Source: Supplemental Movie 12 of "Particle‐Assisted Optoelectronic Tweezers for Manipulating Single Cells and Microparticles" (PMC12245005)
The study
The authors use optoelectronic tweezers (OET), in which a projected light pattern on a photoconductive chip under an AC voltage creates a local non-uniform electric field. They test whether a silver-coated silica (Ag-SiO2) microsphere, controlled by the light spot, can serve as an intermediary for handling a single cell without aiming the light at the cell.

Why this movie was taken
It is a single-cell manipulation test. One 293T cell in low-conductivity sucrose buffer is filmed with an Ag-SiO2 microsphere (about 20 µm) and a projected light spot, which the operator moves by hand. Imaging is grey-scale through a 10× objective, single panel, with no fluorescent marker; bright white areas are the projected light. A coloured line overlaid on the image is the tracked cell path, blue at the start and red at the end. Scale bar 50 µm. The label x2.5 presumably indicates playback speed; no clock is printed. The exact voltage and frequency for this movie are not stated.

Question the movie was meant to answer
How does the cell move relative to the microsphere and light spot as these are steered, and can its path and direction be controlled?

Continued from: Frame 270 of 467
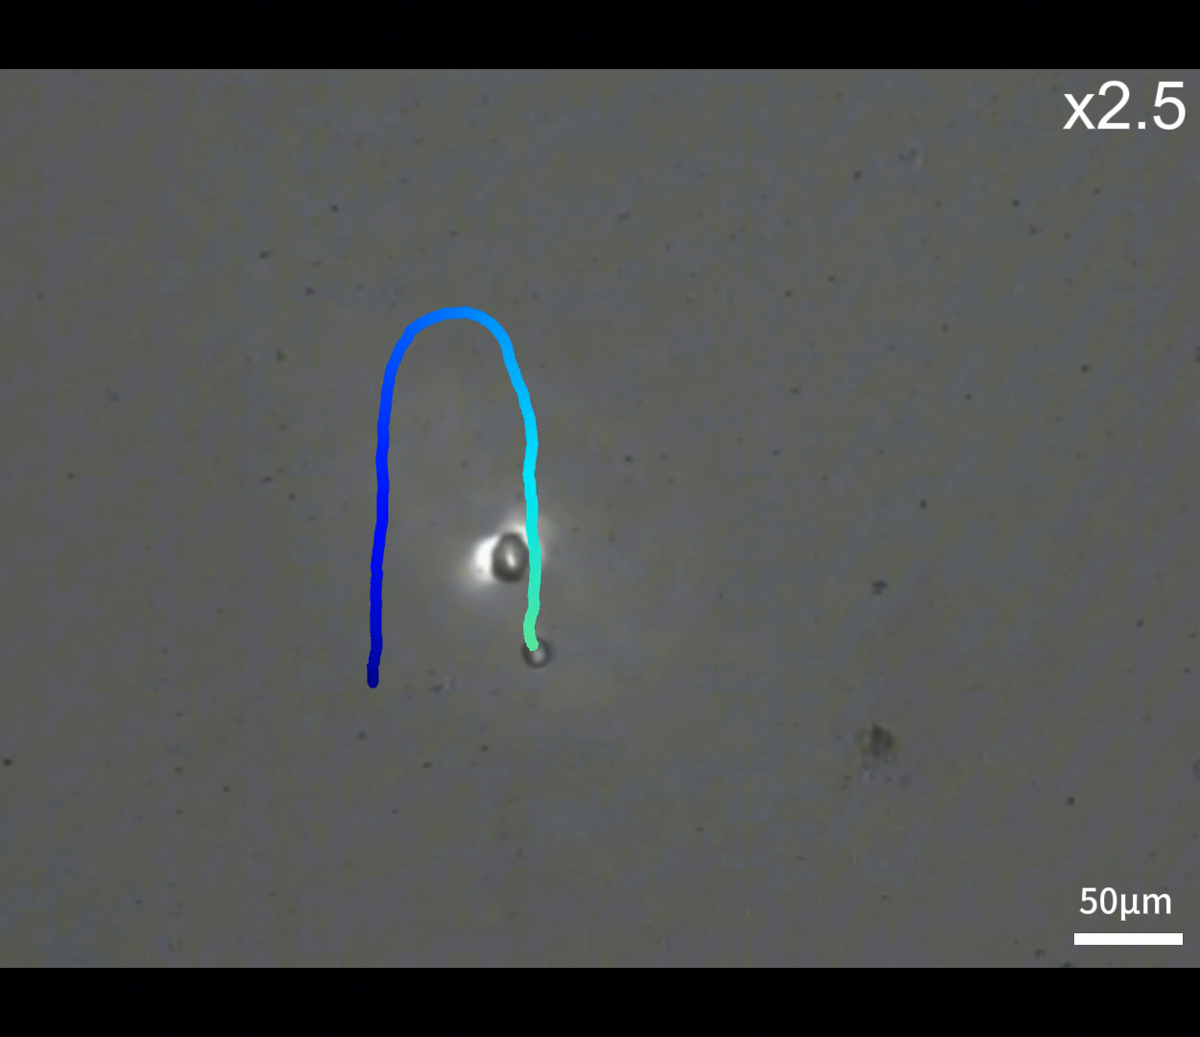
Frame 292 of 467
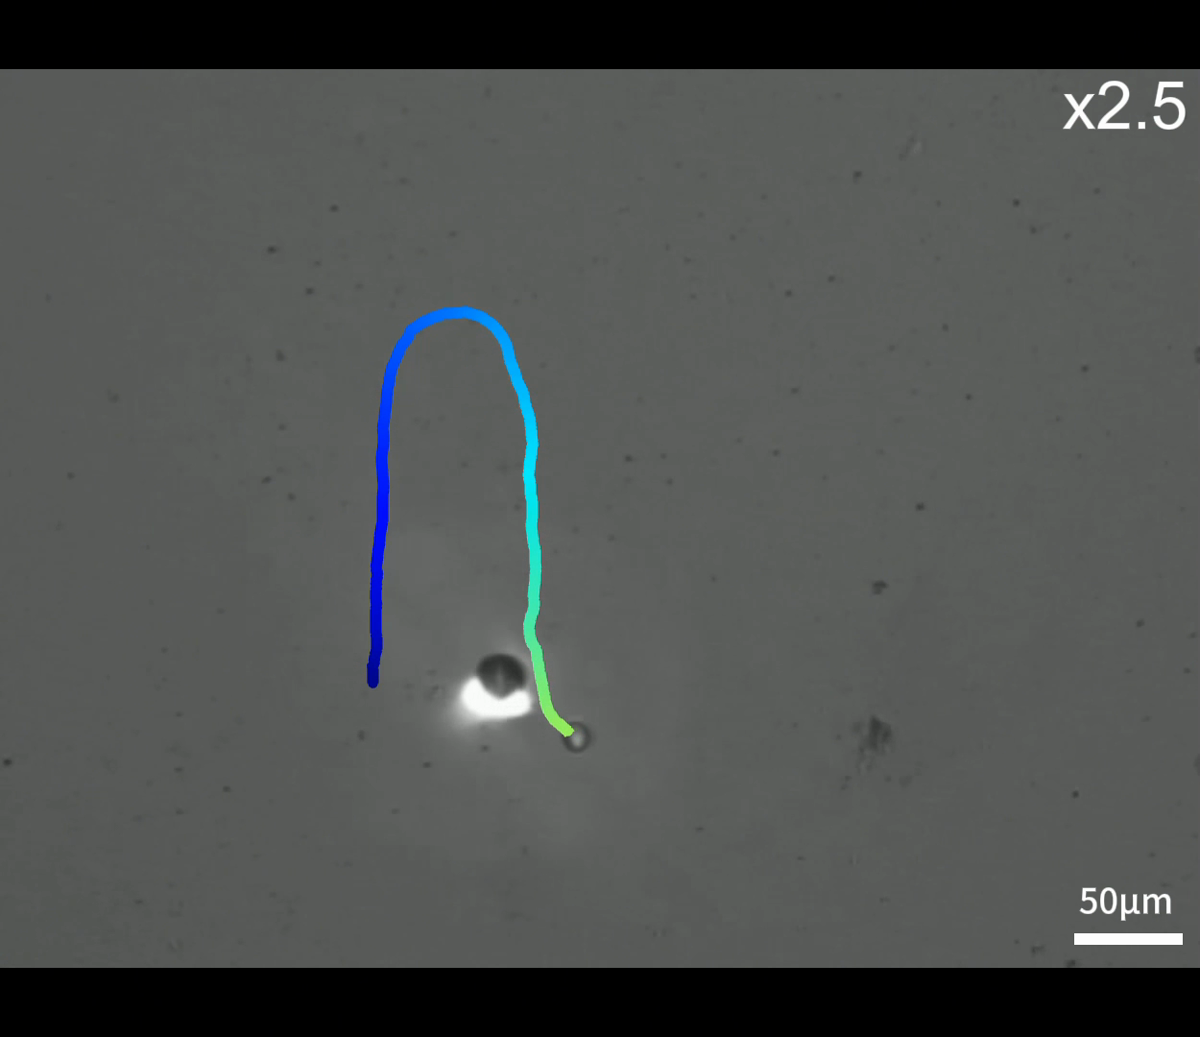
The cell is now steered into a second turn of opposite handedness to the U-turn, away from its outward path, because the operator has moved the sphere from behind it to its inner side. The cell first runs nearly straight with the sphere behind it. As the sphere shifts about 15 µm inward and continues forward, the cell veers outward, ending about 50° off its earlier course. Sphere and cell thus part sideways, which strengthens the case against wake drag. A uniform background flow would not bend the path in both senses, so repulsion remains the best fit, probably between the dipoles induced in cell and sphere, or local outward flow.

The cell covers about 45 µm at a fairly steady pace, while separation stays near 44–48 µm, consistent with a distance-dependent push balanced by drag.

For a time the light lies on the sphere's far side, yet the cell keeps moving. Once light spreads ahead of the sphere, the cell's last step is about 15° more sideways than the sphere–cell line predicts and points directly away from the light. Since light alone attracts such a cell in the paper's Movie 10, this is probably not direct repulsion; the sphere may be polarised most strongly on its lit side. The cell remains round and untouched.

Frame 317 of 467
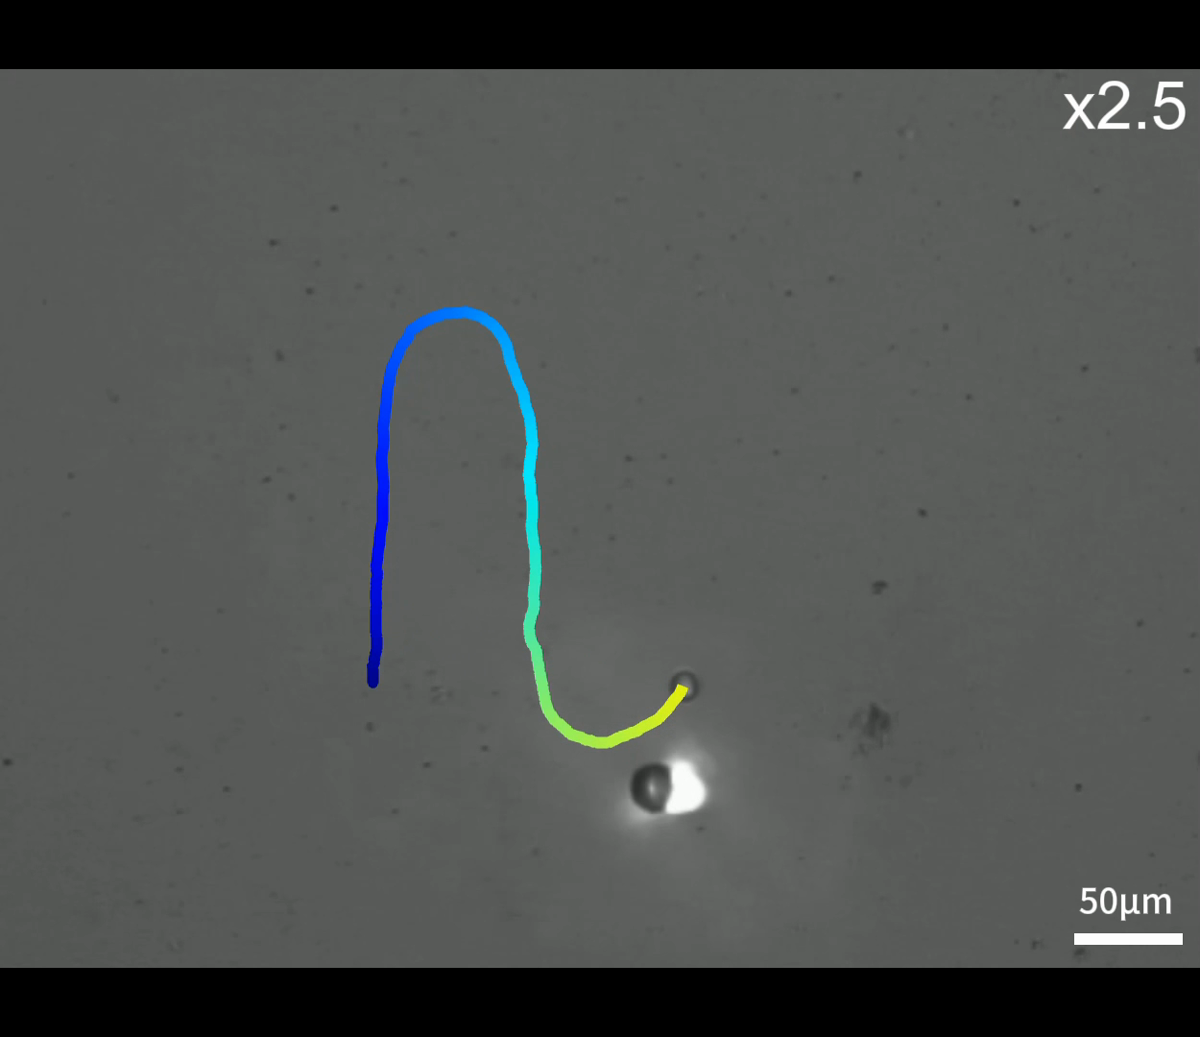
The cell is carried most of the way through a second U-turn, opposite in handedness to the first, because the operator sweeps the sphere around its outside. The line from sphere to cell rotates by about 110°, and the cell's heading turns with it, running 11–18° ahead of that line. Near the end the cell moves at some 70° to the sphere's own travel, which again rules out simple wake drag and shows that a mirror-image turn works equally well.

The sphere covers about 100 µm and the cell about 60 µm, with separation near 46–50 µm. The sphere's final surge brings no clear acceleration of the cell. However, the cell averages slightly faster than in the previous interval despite a slightly wider gap, so distance alone does not set its speed; changing field or flow probably contributes.

Light now leads the sphere. Through this turn the cell's heading fits the line from the visible light, within 3–7°, better than the line from the sphere's centre. Light alone attracts a 293T cell at these settings in the paper's Movie 10, so the lit side of the sphere, probably its most strongly polarised part, is a likelier centre of the push than the light itself. The cell remains round and untouched.

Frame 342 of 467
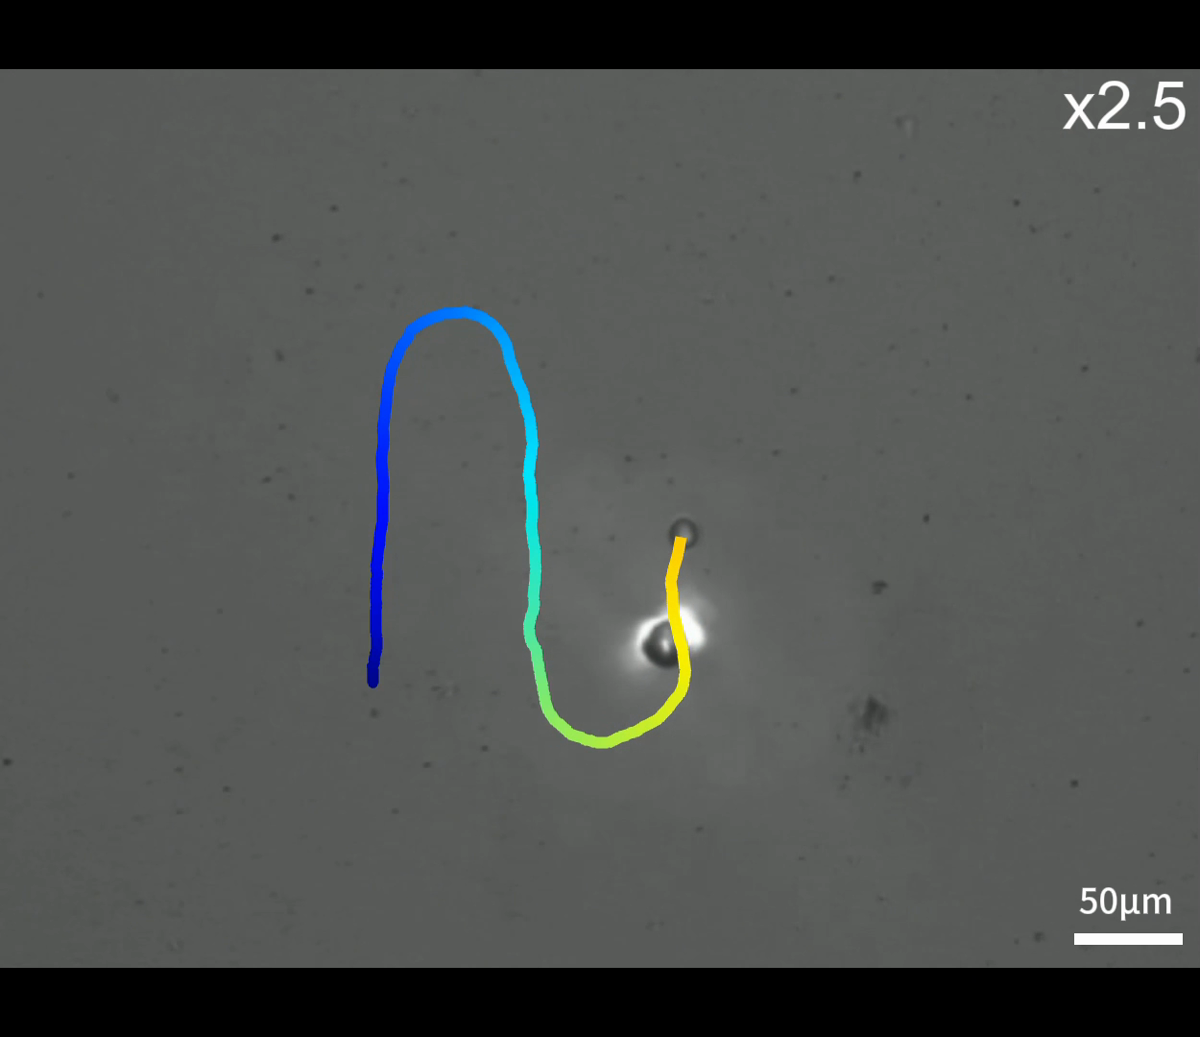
The cell finishes its second U-turn and runs back parallel to its first leg because the microsphere has swung in directly behind it. It covers about 72 µm and the sphere about 90 µm. The cell's pace rises by roughly 40% as the sphere comes in behind it, with the gap falling only from about 49 to 47 µm. The cell then largely keeps that pace as the gap reopens to 53–54 µm. Distance therefore does not set speed alone; light now lies on the sphere's cell-facing side, and the stronger field there may polarise both bodies more.

The clearest evidence is a weave. With the sphere offset to the turn's outer side, the cell drifts about 5 µm inward; once the sphere crosses about 18 µm to the inner side, the cell bends back by about 4–5 µm. This larger repeat of the earlier small deflections supports a push directed away from the sphere, probably between induced dipoles. The cell's heading stays within about 5° of the line from the sphere, whereas the line from the light misses by up to 15°.

The sphere's sideways moves tend to follow the bright light, as expected if it is drawn to it. The cell remains round and untouched.

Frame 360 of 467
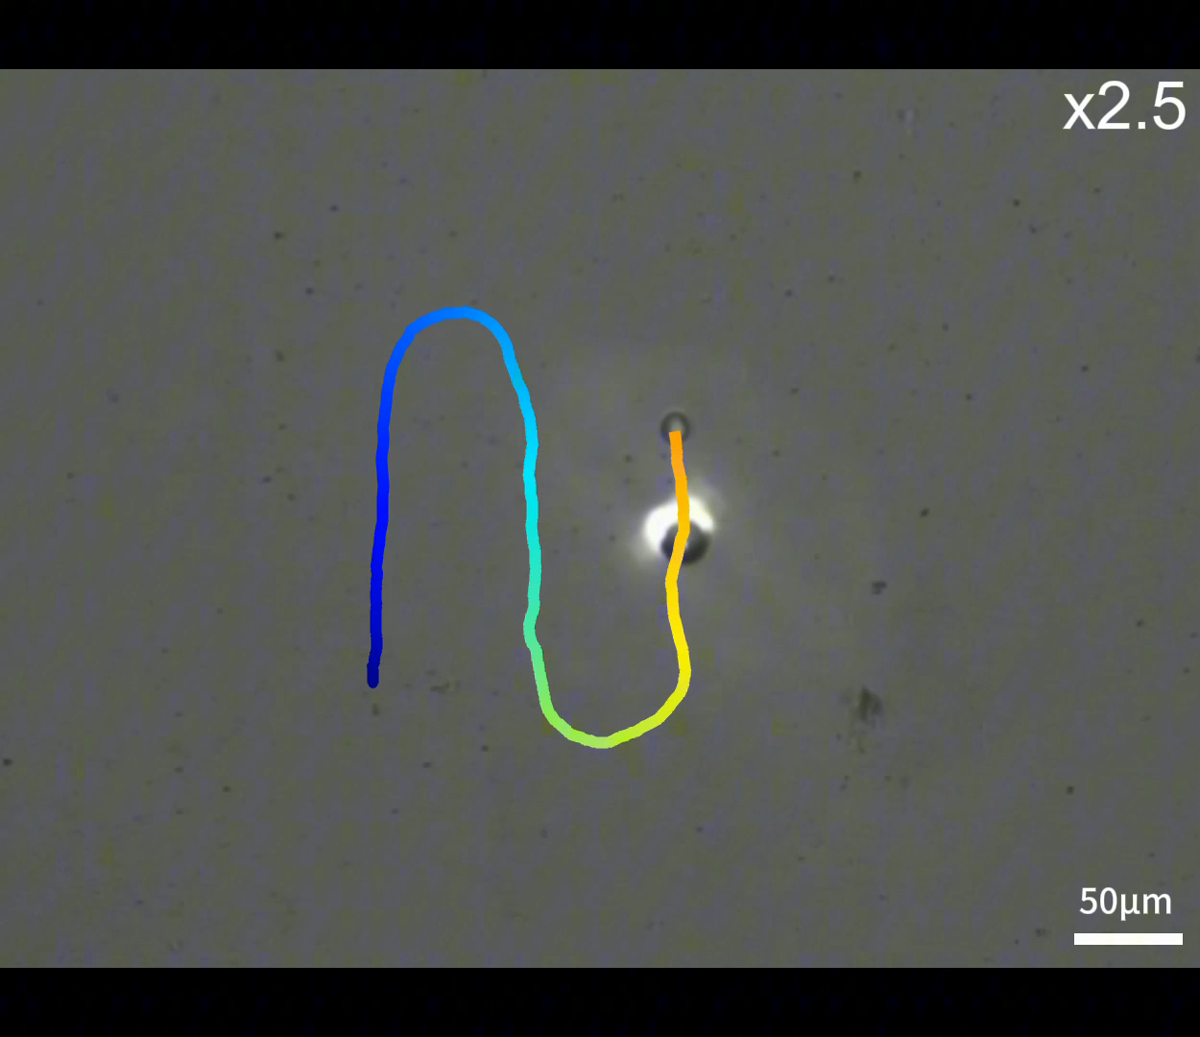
The cell is driven straight on, parallel to its first leg, and its slight weave reverses again. The sphere crosses about 20 µm, from the inner side of the cell's course to the outer side, and the cell's outward drift gives way to about 4 µm of inward drift. This third alternation makes measurement noise or an independent background current unlikely, and again fits repulsion along the line from the sphere, probably between the dipoles induced in cell and sphere, or local outward flow.

Cell and sphere both advance about 50 µm, with the gap at 52–56 µm. As the sphere slows, the gap widens by about 2 µm and the cell slows too. When the sphere surges, the cell quickens to its fastest pace here while the gap hardly changes. A steep repulsion could do this through gap changes too small to measure, but a change in how strongly the sphere is polarised could do the same.

Light shifts toward the inner flank before the sphere moves that way, while the cell continues inward. For most of the interval the cell's heading lies within 5° of the line from the sphere but about 10° off the line from the light, which favours the sphere as the repeller and light as its steering cue. The cell remains round and untouched.

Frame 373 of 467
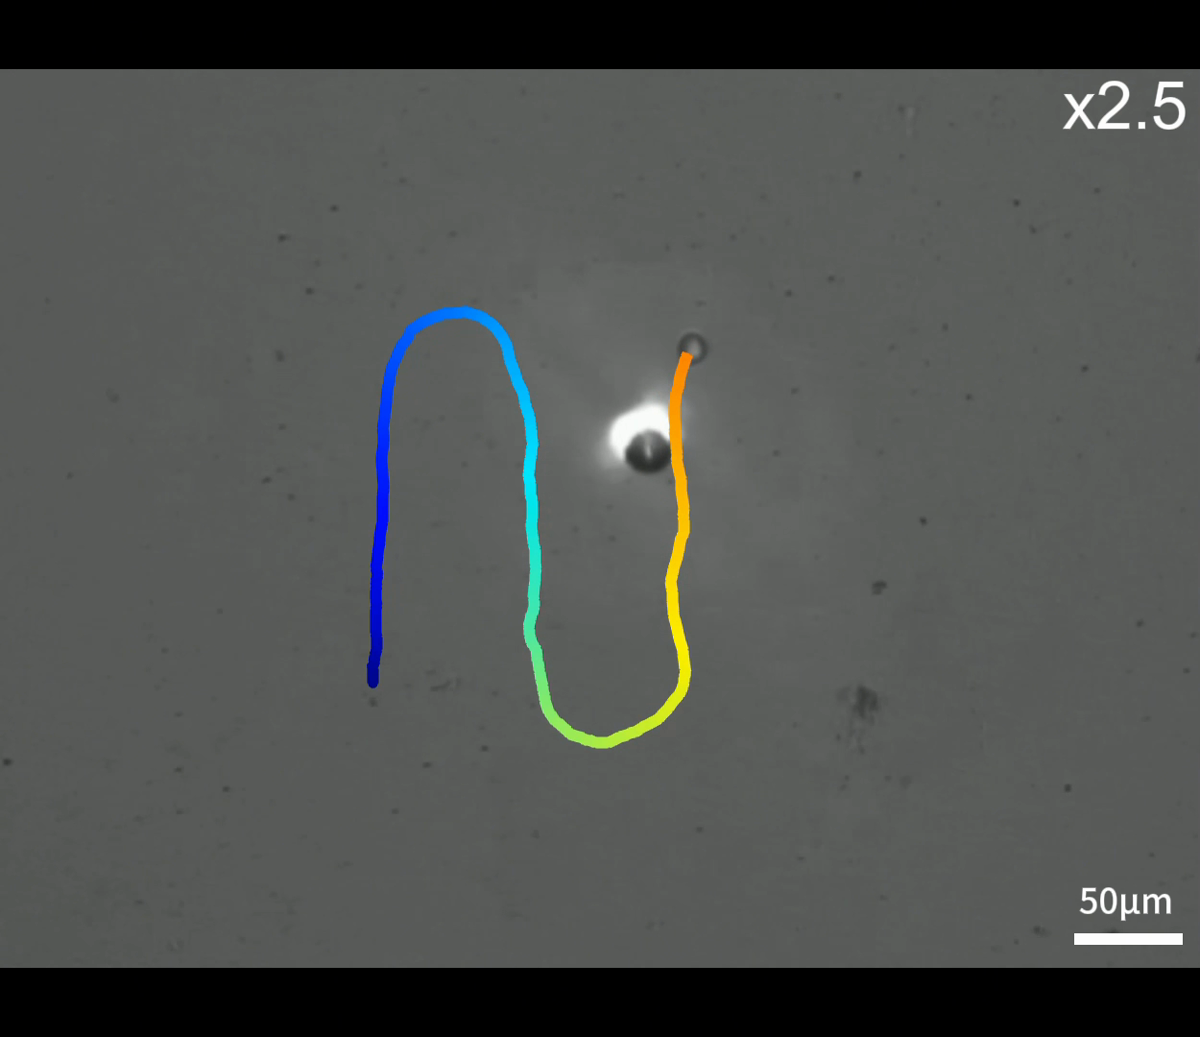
The cell's course bends outward because the operator shifts the sphere from behind it to its inner side, the fourth alternation of the weave. While the sphere is almost directly behind, the cell runs straight; as the sphere moves about 17 µm inward, the cell drifts roughly 8 µm the other way. This is the widest of these small deflections and follows the largest sideways offset. The cell's heading tilts progressively, broadly tracking the line away from the sphere, as expected for repulsion, probably between the dipoles induced in cell and sphere, or local outward flow. It may be the start of a third turn.

The cell covers about 37 µm and the sphere 45 µm, with centre-to-centre separation at 53–56 µm, so the sphere's extra path goes largely into changing the angle of push.

Bright light leads on the sphere's inner flank. Through most of the bend the cell's tilt fits the line from the sphere better, but its last step fits the line from the light better, so this bend does not separate them. The cell remains round and untouched.

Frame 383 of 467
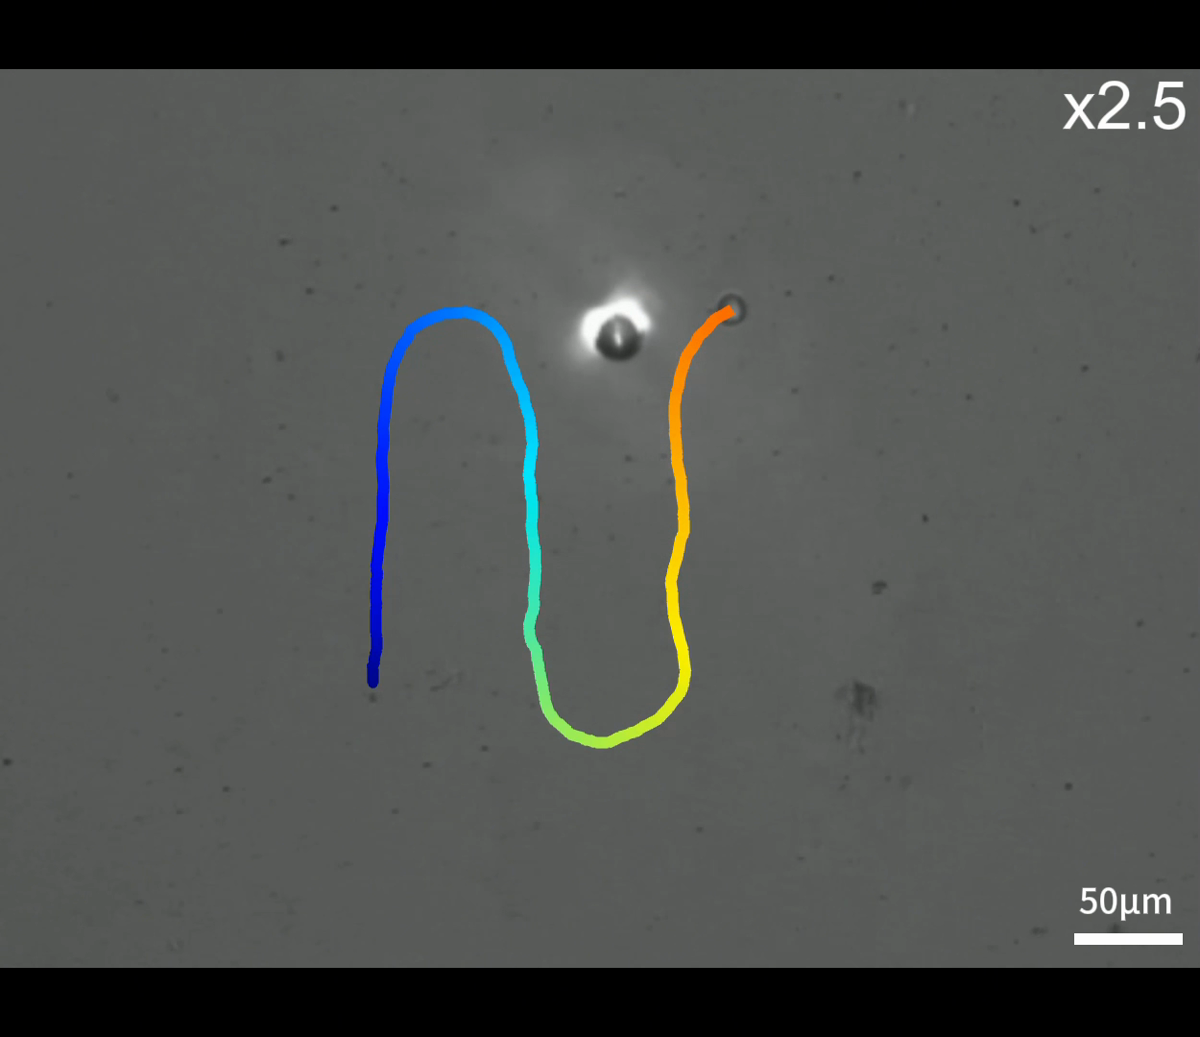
The cell is now clearly entering a third turn, with the same handedness as the first, so the bend noted earlier was its start. The operator drives the sphere past the cell on the side facing its earlier path, which rotates the sphere-to-cell line by about 50°. The cell's heading turns with it, from roughly 30° to 60° off its former course, as expected for repulsion, probably between the dipoles induced in cell and sphere, or local outward flow.

The sphere covers about 54 µm, the cell only about 25 µm, and their centre-to-centre separation stays near 53–55 µm. The sphere moves about half again as fast as in the previous interval, yet the cell does not speed up and slows slightly at the end. Its pace therefore does not follow the sphere's speed, again arguing against wake drag.

Bright light leads the sphere. The cell's last heading lies about 7° from the line drawn from the sphere but about 20° from the line drawn from the light, which favours the sphere as the centre of the push. The cell remains round and untouched.

